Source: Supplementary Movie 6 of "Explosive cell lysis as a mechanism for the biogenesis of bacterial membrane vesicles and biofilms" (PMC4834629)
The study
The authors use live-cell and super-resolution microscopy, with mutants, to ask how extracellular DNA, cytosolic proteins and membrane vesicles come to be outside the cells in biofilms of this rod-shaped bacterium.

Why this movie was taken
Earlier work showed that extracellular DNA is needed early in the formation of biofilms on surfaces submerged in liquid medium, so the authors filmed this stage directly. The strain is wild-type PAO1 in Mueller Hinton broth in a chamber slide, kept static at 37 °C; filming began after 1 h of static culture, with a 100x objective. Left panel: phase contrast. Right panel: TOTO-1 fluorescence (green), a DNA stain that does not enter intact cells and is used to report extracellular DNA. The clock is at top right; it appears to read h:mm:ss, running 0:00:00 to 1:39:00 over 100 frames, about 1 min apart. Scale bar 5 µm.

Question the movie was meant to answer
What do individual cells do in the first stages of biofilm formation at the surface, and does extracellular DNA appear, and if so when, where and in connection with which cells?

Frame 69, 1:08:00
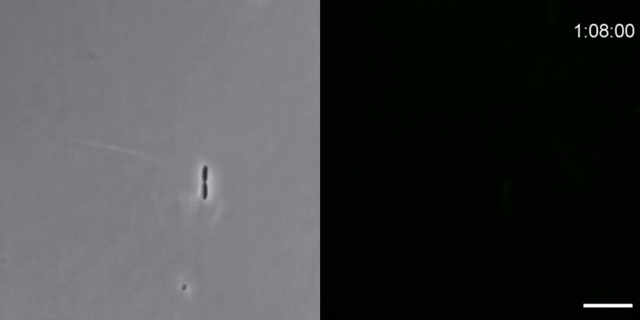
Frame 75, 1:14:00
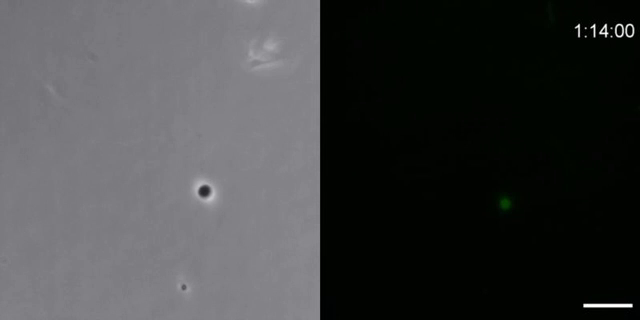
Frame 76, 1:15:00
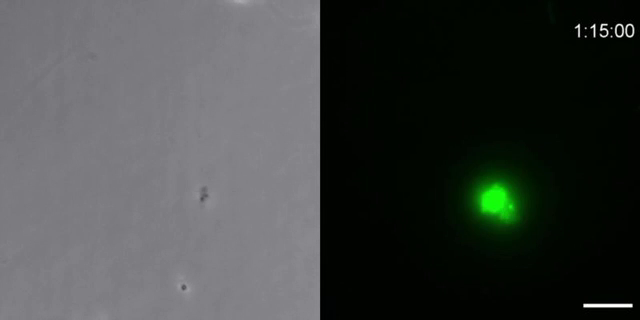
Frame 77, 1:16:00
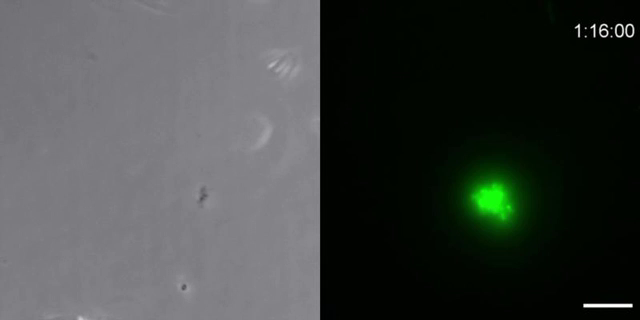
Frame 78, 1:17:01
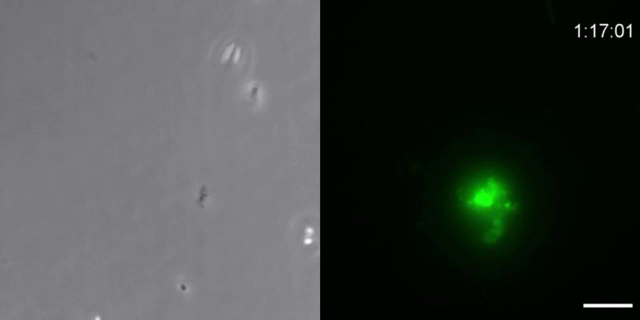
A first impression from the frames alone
One attached rod rounds into a sphere, then bursts within a frame interval and leaves the first large deposit of extracellular DNA. Seen: the founder is still a constricted rod at 1:10. By the next frames it is a phase-dark sphere, which lasts to 1:14. At 1:15 the dark body is gone, a few granules remain and TOTO-1 jumps from a dim disc to a saturated cloud about 4 µm across. Known: a Gram-negative rod keeps its shape through peptidoglycan, so a sphere implies wall failure, and a chromosome outside the cell implies envelope rupture. Inference: early extracellular DNA here comes from sudden lysis of a single cell, not secretion or gradual leakage. Loss of phase density means that cytosolic protein and membrane fragments were released in the same event. Endolysin is a candidate, but light damage is not excluded by this movie.

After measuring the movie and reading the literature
Attached bacterium rounds, bursts and spills its DNA
In this movie one bacterium stuck to the surface turned from a rod into a ball, stayed a ball for three to five minutes, then burst and left a cloud of DNA; this is the event the source paper made the movie to show and prints in its Figure 4a.

What is untested comes first: this movie cannot show what killed the cell. No endolysin-mutant or light-off movie of submerged culture can be opened, and the event is one cell in one field.

What is seen is clear. A constricted rod that had hardly lengthened in an hour became a phase-dark sphere about 1.06 um across within one frame interval after 1:10, held its size through 1:14, and by 1:15 was reduced to granules while the DNA stain jumped at least 13-fold into a clipped cloud. Gain jumps occur only later. The sphere sat on the rod's lower half, so I asked whether only one daughter had rounded. Phase deficit and area ratios favour the whole rod, with about one chance in five for the alternative.

The same kind of burst is seen in 4 of 5 other movies and 5 of 7 other round cells. DNA appears at 3 of 3 bursts filmed with a DNA dye, including this one. Two bursts happened without dye or excitation light. The exceptions are a second round cell in Movie 3 and the one in Movie 2, which did not burst in view.

For cause I rely on the paper: no round cells or bursts without lys in submerged culture and almost no DNA sites without lys activity in interstitial biofilms. Fluorescence imaging raised burst frequency about five-fold there, so light may have triggered this cell. Release of protein and membrane from it is inferred.

The first reader's 'not gradual leakage' is right for bulk release but incomplete. Stain inside the unburst sphere more than doubled over three minutes at constant diameter. That is 1 of 1 here against 0 of 3 round cells in Movies 1 and 3; one of those was followed for about five minutes and stayed no brighter than its surroundings. One Movie 3 frame is ambiguous, with faint stain before the cell disappears in phase. The paper says round cells exclude dye until they explode. Light damage or autofluorescence remain open, so this is a lead, not a result.

Figure 4a is this cell and the movie legend states the event. Later papers extend it to holins, pyocin-inducing mutation and antibiotic stress. The finding is confirmed, belongs to the source paper, and scores low. A useful next step is to count, in liquid culture, how many spheres take up dye before bursting at different light doses, with holin and lys mutants.

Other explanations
(a) Phototoxic burst not needing Lys: 0.08. For: imaging every minute, founder not growing, dye entry before the burst. Against: bursts without light in Movie 4 (2 events), none reported without lys. Light acting as a trigger through Lys is compatible with the best explanation.
(b) Only the lower daughter rounded and the upper one swam off between frames: 0.2. For: sphere centred on the lower lobe; free rods in the field are about half-founder length (about 18-21 px) and one is near by frame 73-74, although that one is 27.5 px. Against: phase deficit of the sphere (6588, 6572, 6261, 6113) matches the whole rod (6370), not the lower lobe (3429); sphere-to-rod area ratio d2/(wL) is 0.95 for the whole rod and 1.93 for the lower lobe, against 1.10 for the whole-rod rounding in Movie 5. Caveats: phase deficit is not linear in mass, phase FWHM underestimates thin rods, and the Movie 5 value is from GFP. It would not change the burst.
(c) A different cell swam in, or a rod seen end-on: under 0.02. The sphere stays within 1 px for 4 frames and granules remain there.
(d) Splice, focus or gain artefact: under 0.01; the background is unchanged at frames 71-75 and gain jumps occur at 79 and 88.
(e) Secretion or slow leakage as the main source: under 0.02; at least 13-fold one-frame step with loss of the body.
(f) The pre-burst green rise is autofluorescence or light damage rather than a normal step: about 0.4. Constant diameter speaks against geometry, but there is no dye-free control.

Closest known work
Nearest: PMC4834629 (source, opened): same cell, same claim. Nothing of the assigned finding is left as new. PMC8131026 (opened, passages): submerged PAO1 with TOTO-1 from 1 h at 30-min intervals; three holins feed Lys-mediated release and release sites seed clusters; no minute-scale single-cell course in the passages read. PMC8609362 (opened, passages): xerC-mutant PA14 lyse explosively, occasionally via a sphere; agarose pads, mutation-driven. PMC10896071 (opened, passages): levofloxacin-treated PAO1 and PA14 form spheroplasts before explosive lysis, recA-dependent; gradual propidium uptake listed as a separate fate. PMC7815802, PMC8289217, PMC10710452 (not opened; search text only): explosive lysis in other Pseudomonas, phage-infected E. coli, Burkholderia. Left over: the time course of dye entry in this one sphere, not found described in what I read.

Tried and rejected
Splice or focus loss at f71-76: none. Absolute volume from phase FWHM (0.33 to 0.64 um3): rejected because thin rods are underestimated. Early leak in the rod: dropped because an edge object rose too. My earlier statement that Movies 1 and 3 show no signal before the burst is narrowed: in Movie 3 frame 6 the upper round cell still looks intact in phase (mean 82.9 versus 82.5 before) while a faint red patch already covers it (cell 10.05 versus 9.0 background; patch 4186 px, several times the cell's area). A patch wider than the cell suggests the red image was taken just after the burst (inference), but a brief leak is not excluded. Frames 1-5 show none. Display compression flattens Movie 3's background, so very dim signal there would be missed; the later release is detected with the same measurement. Whole-rod versus one-daughter rounding: tested, whole rod favoured. Literature search for dye entry before the burst: no direct match in returns or passages read.

